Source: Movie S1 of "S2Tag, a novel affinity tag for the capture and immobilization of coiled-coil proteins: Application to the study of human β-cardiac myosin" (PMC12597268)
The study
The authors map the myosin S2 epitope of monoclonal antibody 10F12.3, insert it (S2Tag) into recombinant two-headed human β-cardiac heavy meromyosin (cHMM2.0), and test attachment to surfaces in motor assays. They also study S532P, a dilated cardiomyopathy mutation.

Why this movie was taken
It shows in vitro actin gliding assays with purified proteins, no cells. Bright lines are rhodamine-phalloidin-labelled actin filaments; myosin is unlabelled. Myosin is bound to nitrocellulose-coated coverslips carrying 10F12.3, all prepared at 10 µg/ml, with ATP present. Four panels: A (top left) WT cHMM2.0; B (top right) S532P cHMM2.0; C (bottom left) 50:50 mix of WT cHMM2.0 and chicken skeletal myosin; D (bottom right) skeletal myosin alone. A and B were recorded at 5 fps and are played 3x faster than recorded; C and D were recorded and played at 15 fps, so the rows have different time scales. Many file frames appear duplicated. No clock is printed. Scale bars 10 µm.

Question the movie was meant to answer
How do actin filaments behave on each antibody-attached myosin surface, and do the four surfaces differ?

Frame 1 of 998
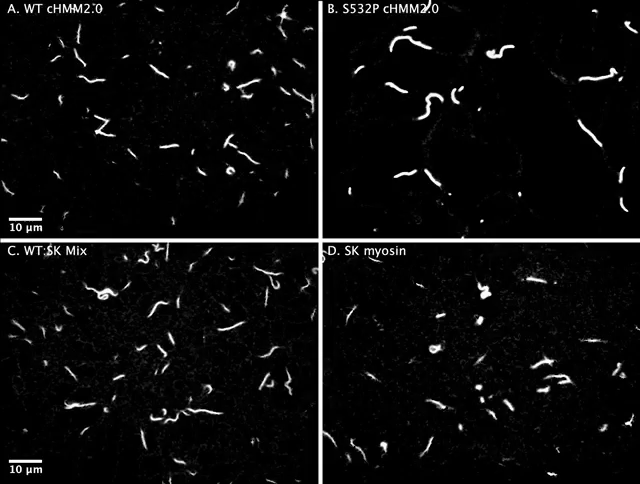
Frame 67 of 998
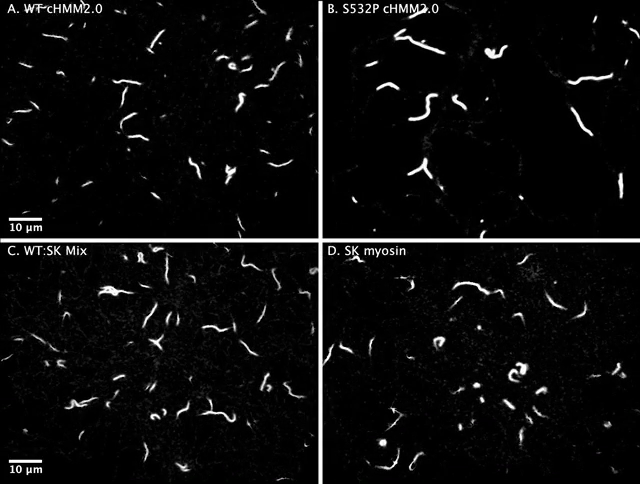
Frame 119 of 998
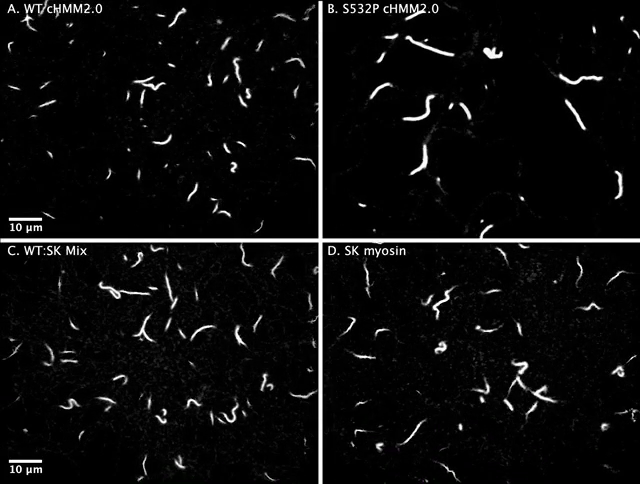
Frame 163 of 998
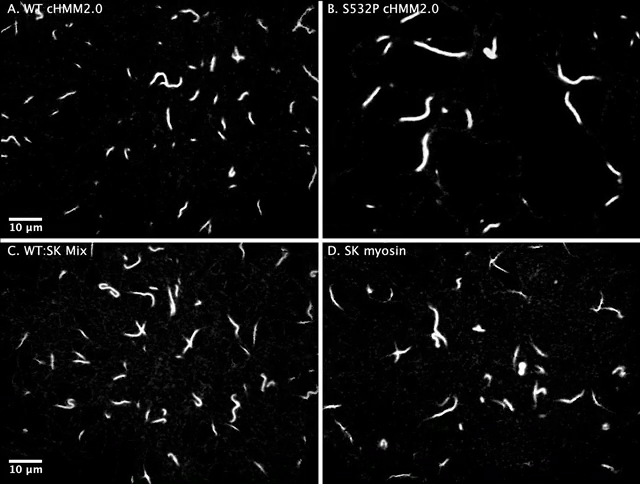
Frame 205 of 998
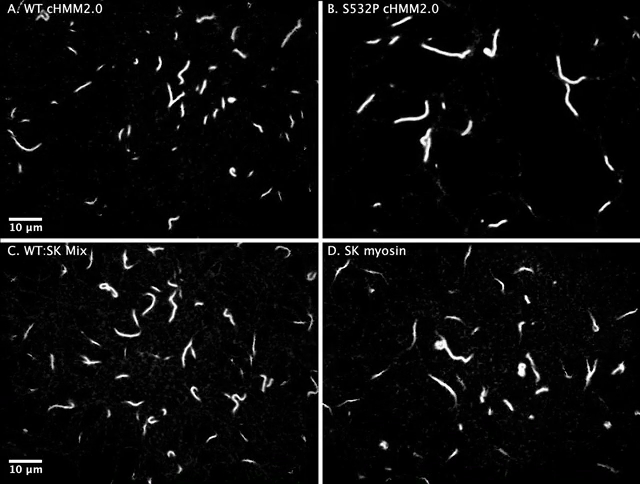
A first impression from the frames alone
Very short actin fragments stay attached to S532P heads and glide for most of the movie. Frames show two near-spot-sized fragments that can be followed through the sampled frames, one from 1 to about 797 and the other from about 257 to 883, along smooth curved paths. With the stated playback correction, each lasts about a minute or more of real time. By eye the second covers a few tens of µm at a speed similar to longer S532P filaments, while the first moves in slow and faster stretches. Established knowledge: short filaments reach few heads and are easily lost when heads spend little time bound. Inference: S532P heads may hold actin for a large fraction of their cycle, or local density is high, which would favour slow cycling or detachment over loss of contact. A viscous crowding agent, if used, could also retain fragments.

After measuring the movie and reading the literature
Short actin pieces glide long on mutant myosin
Two very short actin pieces glide on mutant heart myosin for over 80 seconds, but some similar pieces on normal myosin travel as far in less time, and the fluid contains a thickener that can keep actin near the surface, so one movie cannot tell whether the mutant grips actin longer.

What could not be tested comes first: there is one S532P field, no assay without methylcellulose, no measured density of active heads and no S532P duty ratio. The cause of retention is therefore inferred.

The observation holds for 2 of 2 named fragments. A near-spot-sized piece of actin is followed without a gap from frame 1 to the lower edge at about frame 813, at least 81 s; a longer piece from frame 1, not 257, to about 881, at least 88 s. The second glides steadily at 0.56 µm/s. The first alternates runs of 0.6-0.7 µm/s with pauses filling 40% of its time.

Does S532P hold actin longer? In distance, WT has equals: 23 of 177 small WT track pieces go at least as far as the first fragment and 5 of 177 as far as the second, against 5 and 1 of 20 on S532P; several WT pieces were checked by eye. In time, S532P pieces last longer: 6 of 20 exceed 60 s, against 1 of 177 on WT. Slow gliding produces that without longer holding, and WT tracks are cut by crossings, but it is a result on the first reader's side. Flagged isolated losses give an S532P/WT ratio of 0.42 per second (CI 0.05-1.9) and 1.33 per µm (0.14-5.97). Looking at each event showed that one of the two S532P losses is false, so the S532P rate is based on a single event, and both ratios then fall below 1. The data neither show nor exclude better holding.

The ordinary account is enough: the buffer has 0.5% methyl cellulose and loading is at the speed optimum for both motors. Gliding in methylcellulose has been analysed for filaments of 0.3-3.25 µm with run and stop times, and skeletal HMM slides sub-2 µm filaments. The supplement attributes brief pauses to surface defects. The paper's S532P evidence is speed and mixing force; trap lifetimes are WT only. Fig. S4 could be read only as a legend.

A side result: faint lines seen in frames 1-160 lie under later tracks in 6 of 6 S532P cases and about 90-94% of 226 tracks in the other panels, and stay in place (early-late correlation 0.54-0.63). They could be blocking actin that gained dye, or residue of traffic. Guidance is untested, and a path-reuse test went against it.

Verdict: a correct observation with an ordinary sufficient cause; the duty-ratio reading cannot be decided here.

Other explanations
1) Longer holding by S532P heads (higher duty ratio). For: longer times in view, one real isolated loss. Against: 2 fragments, one panel; slower travel alone lengthens time in view; per-distance loss is not distinguishable; F1 pauses 40% of the time, unlike smooth holding. The mixing curve was fitted with a force ratio of 1.0, which is indirect; trap lifetimes are for WT only. About 15%. 
2) Faint static network holds or guides fragments. For: F1's and F2's later paths are faintly lit in the first 40 kept frames; a map from frames 1-160 is brighter on than off the path for 6 of 6 B tracks, and about 91% of 115 A, 94% of 71 C and 90% of 40 D, all starting after frame 400. Against: path-reuse test found no excess reuse in any panel, and less in B (0.067 against 0.113); F2's trail was not clearly brighter after passage; tracks share paths and are not independent; no test links the network to retention. As main cause about 10%. 
3) F1's pauses are surface pinning or dead heads. For: static dots in panel B; supplement attributes brief pauses to surface defects. About 65% for the pauses only. 
4) Fragment replacement or display artefact: unlikely for F1/F2, no gaps and steps of 2 px or less, despite the brief dimming near frame 285.

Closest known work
Nearest: PMC3812040 (opened, passages): smooth-muscle myosin gliding in methylcellulose, with speed, motile fraction, run and stop times by filament length, 0.3-3.25 µm. Same: filaments of this size tracked with runs and stops. Differs: other myosin, no S532P. Left as new: only the example on S532P. 
PMC12597268 (source, opened): same movie; slow S532P gliding, methylcellulose, pauses at defects; no retention analysis. 
PMC4995457 (opened, passages): below a minimum number of HMM the filament diffuses away; mean sliding lengths about 0.6-1.75 µm. Same kind of short sliding actin; skeletal HMM. 
PMC6494787 (opened, passages): 0.64% methylcellulose and 1 µM unlabelled blocking actin; methylcellulose said to have minimal effect on velocity. Same additives; no cardiac mutant or retention times. 
PMC5220080 (opened, passages): duty-ratio definition; no S532P passage returned. 
PMC5524339 (not opened, abstract): intermittent sliding with rare strongly bound mutant heads; possible parallel to F1. 
Searches for S532P showed only the source naming it in titles or openings.

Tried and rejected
My first draft said that S532P loses the smallest fragments more per µm than WT (0.019 against 0.011); withdrawn, because one of its two losses is false. It also said WT largely refutes the idea; narrowed to cannot tell. 
Raw track-end rates (0.10 against 0.024 per s) favour S532P holding but mostly count crossings and tracker breaks on the crowded WT field. 
F1 shedding material (intensity down 43%, trail brighter after passage): F1 moves to the field corner while F2, moving inwards, brightens, so uneven illumination may explain the intensity; F2's trail gave no clear increase. 
Path-reuse test came out against channelling; merged objects may hide reuse. Its first run returned nothing. 
Lateral test with a 25-frame margin: 18 of 18 in B, but a slow filament's own front could contaminate it; replaced by a check, which has only 6 B tracks.

